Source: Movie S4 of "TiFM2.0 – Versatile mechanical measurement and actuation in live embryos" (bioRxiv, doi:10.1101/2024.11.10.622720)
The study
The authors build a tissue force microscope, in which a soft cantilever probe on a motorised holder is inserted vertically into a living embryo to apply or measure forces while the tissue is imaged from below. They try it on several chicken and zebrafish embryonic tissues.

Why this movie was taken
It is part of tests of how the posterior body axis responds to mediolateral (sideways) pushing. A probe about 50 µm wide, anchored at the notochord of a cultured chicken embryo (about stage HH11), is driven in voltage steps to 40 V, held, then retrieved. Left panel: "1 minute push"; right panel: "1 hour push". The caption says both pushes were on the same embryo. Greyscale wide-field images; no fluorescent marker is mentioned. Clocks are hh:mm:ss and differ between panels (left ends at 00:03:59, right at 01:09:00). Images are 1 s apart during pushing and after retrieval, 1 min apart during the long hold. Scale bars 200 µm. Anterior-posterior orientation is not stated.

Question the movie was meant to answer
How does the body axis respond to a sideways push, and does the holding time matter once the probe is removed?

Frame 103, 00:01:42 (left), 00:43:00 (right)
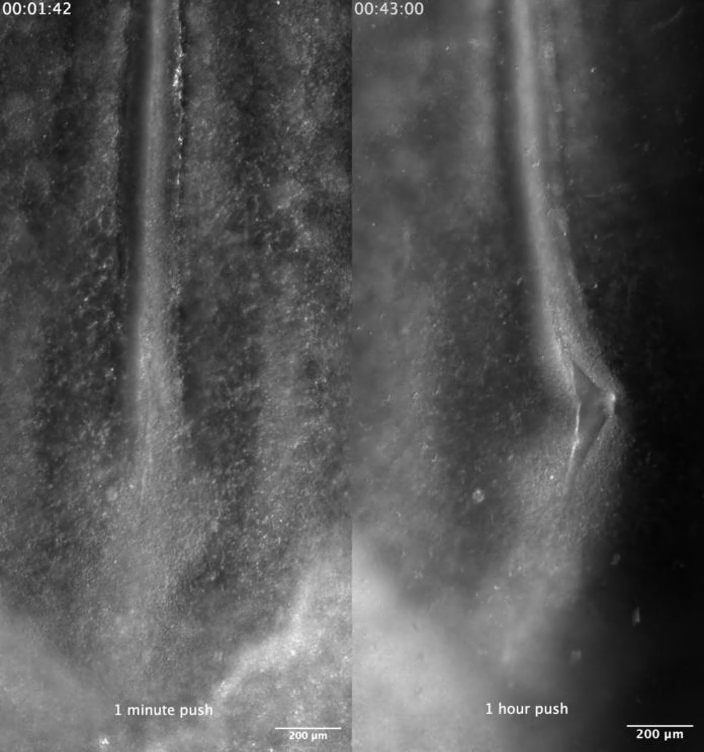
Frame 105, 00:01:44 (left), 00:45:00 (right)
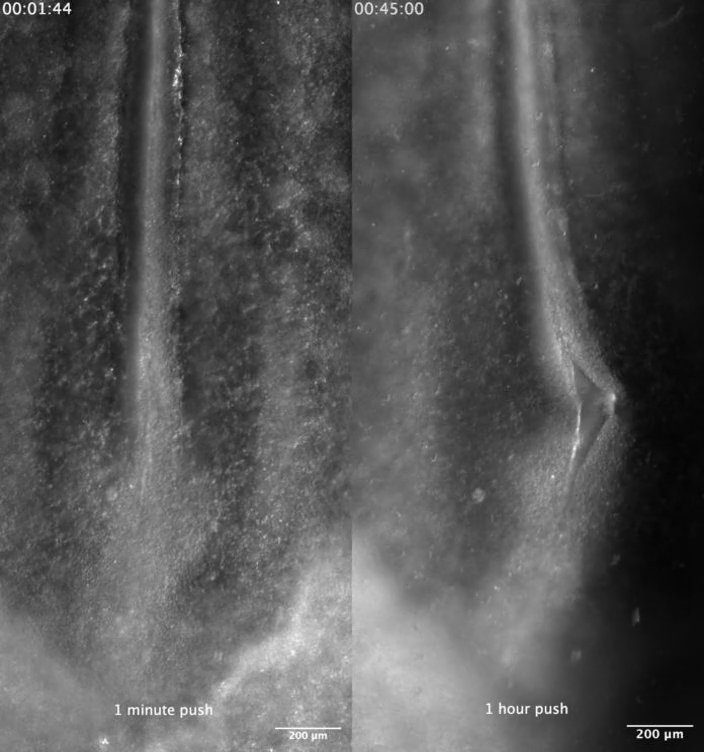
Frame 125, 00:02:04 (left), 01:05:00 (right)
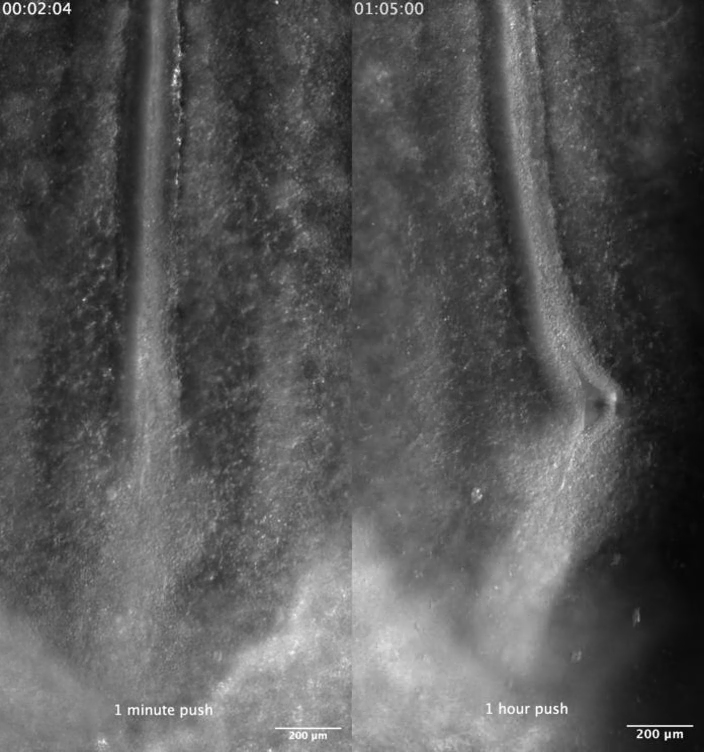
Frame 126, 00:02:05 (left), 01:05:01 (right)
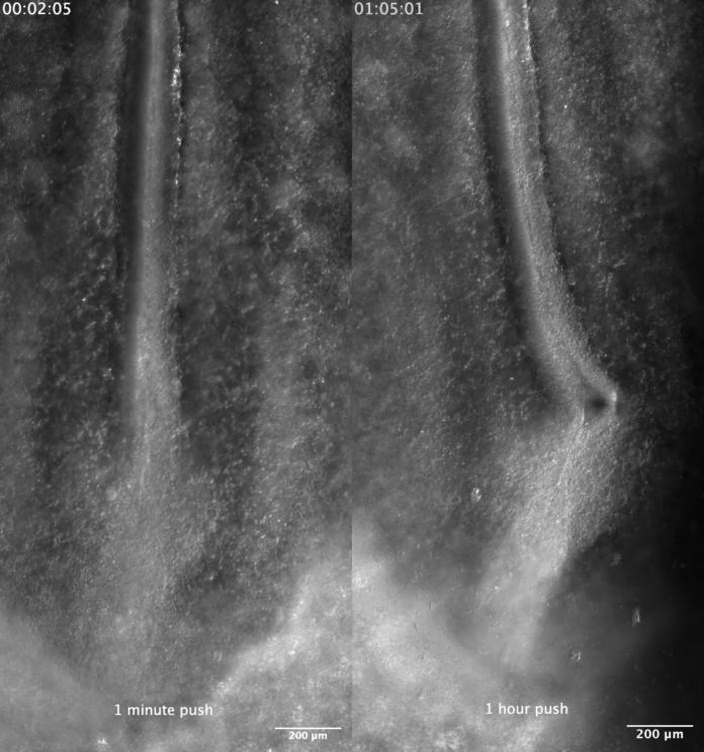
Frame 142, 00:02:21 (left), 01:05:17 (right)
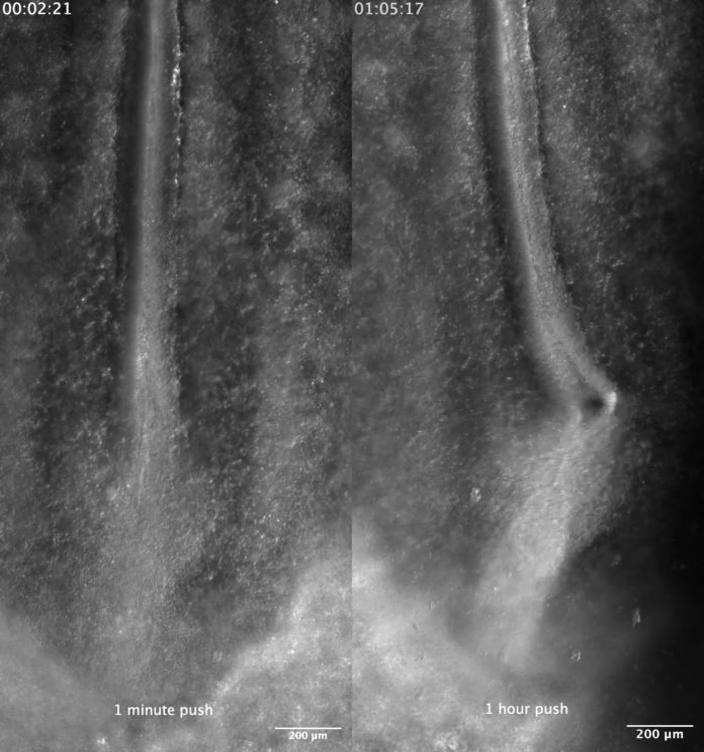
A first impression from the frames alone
The split behind the probe zips shut while the probe is still in place. The wedge stays open for about 50 min, then closes from its posterior end after about 00:52, and closes further across the imaging switch at 01:05:00-01:05:01, leaving a faint crease. The probe tip has not moved back. In the short push, closure came only on unloading. Closure under load implies that local opening stress has fallen or that something presses or pulls the faces together. The posterior mass advances and the anterior tissue comes into focus over the same minutes, so passive pressing or a height change is as likely as active zippering by adhesion or actomyosin.

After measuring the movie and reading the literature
Split behind a held probe narrows, reversibly
In one chick embryo pushed sideways for an hour, the split behind the stationary probe does narrow late in the hold, but it had already opened and narrowed before, and whether the tissue is passively shifting or actively closing cannot be settled from this movie.

The cause of the closure cannot be settled here: tests that would separate passive from active closure (z-stack, reporter, inhibitor, reloading, a second embryo) are missing, and one test I could run went partly against the passive reading. A far-field strain fit predicts only -2.6 of the -9.4 px narrowing at frames 108-125, and 0 of 261 intact point pairs narrowed as much. The closure is concentrated at the split.

What is seen, in 1 split of 1 embryo, is real narrowing with the probe in place. The posterior apex retreats and a crease remains. Right-flank texture moves 7-10 px left toward a nearly stationary left ridge while probe and speck move less than 1 px. Points on the two faces approach by about 13 px, near 39 um, from frame 100 to 125.

The stated timing is wrong. Separation widens to about frame 72, narrows to frame 82, reopens to a maximum at 92-96, then narrows from about frame 98-100 (clock about 00:40) to near its frame-60 value. The first narrowing reversed, so narrowing in this split is not by itself healing, and the last state was never tested for reopening.

The late narrowing coincides with motion of the whole field: posterior mass, anterior axis and left flank all reverse an earlier posteriorward drift. Anterior sharpness rises then, and speck and probe blur, though they were already losing sharpness earlier. In the single jolt at frame 82 the tissue shifts, sharpens and the gap narrows, then all reverse. Against this, the sharpness correlation is not significant before frame 108, and left-flank spans widened during the first narrowing. At 01:05:00-01:05:01 the tissue shifts several pixels in a stated second and is then still, so that step is not evidence for fast closure.

I still favour passive movement of a compliant slit (about 55%), because the widenings are local too (+6.4 against +1.2 px predicted) and narrowing is reversible. Active closure (20%) and local stress relaxation (12%) remain open. The driver is inferred.

The source paper does not describe this split: Figure 5H-I plots probe position and later relaxation, Figure 2 shows tears in another tissue, and Figure S1 concerns calibration and oscillation. The nearest paper, by the same group, reports that thin probe slits here heal within an hour. What is left as new is one split that opens and narrows reversibly under a held push. Interest is low.

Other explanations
Active local closure (adhesion, actomyosin, crawling): about 20%. For: narrowing exceeds the far-field prediction, 0 of 261 intact pairs match it, and slits left by probes are reported to heal in under 1 h. Against: an earlier narrowing reversed, the end separation only matches frame 60, and field-wide motion occurs at the same time. No reporter, inhibitor or reload test.
Fall of local opening stress (viscoplastic relaxation): about 12%. For: the paper infers plasticity over an hour, and the closure is local. Against: opening is non-monotonic. Figure 5H shows the E2 probe rising slowly and levelling off below the air-control mean but within or near its error bars, so it does not measure local stress at the split.
Pure focus artefact: about 8% as sole cause. For: sharpness changes and the 125-126 switch. Against: tracked points on the two sides converge while probe and speck stay still. It probably exaggerates the wedge's apparent shortening.
Other or mixed: about 5%.

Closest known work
PMC10259510 (opened at passages), nearest: the authors' earlier TiFM paper, chick body axis. Same: slits under 20 um heal in under 1 h; insertion sites become hard to see within minutes of retraction without foil. Differs: that is cut wounds or healing after retraction, and no tearing was seen under axial load. Left as new: reversible opening and narrowing of a split with the laterally loaded probe still in place, in one embryo.
PMC10241863 (opened at passages): cuts lateral to the chick axis open wider and more persistently under raised tissue tension. Same: gap width depends on sheet tension. Differs: surgical cuts, no local probe.
PMC4309897 and PMC8126771 (search abstracts only): actomyosin gap closure, a mechanism not tested here.

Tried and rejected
Closure fully explained by field-wide strain: rejected by the affine test, against my first reading. Stage drift: rejected, speck and probe static. Pure focus as sole cause: rejected by point convergence. Dark-wedge segmentation: failed as texture and contrast changed. S1 tear as control: dark area fell from about 460 to 320 px under hold, by a fixed intensity threshold; this could be partial closure under load in another tissue, which would go against my reading of no repeat, or a brightness change; not counted either way. Right-flank pair R1-R2 widened 26 to 33 px at frames 105-125, against a uniform narrowing of the field; it lies in the dark, poorly matched region. Probe and speck sharpness also fell early in the hold (probe 0.51 to 0.30, frames 61-80), so their late blur is not specific to closure.

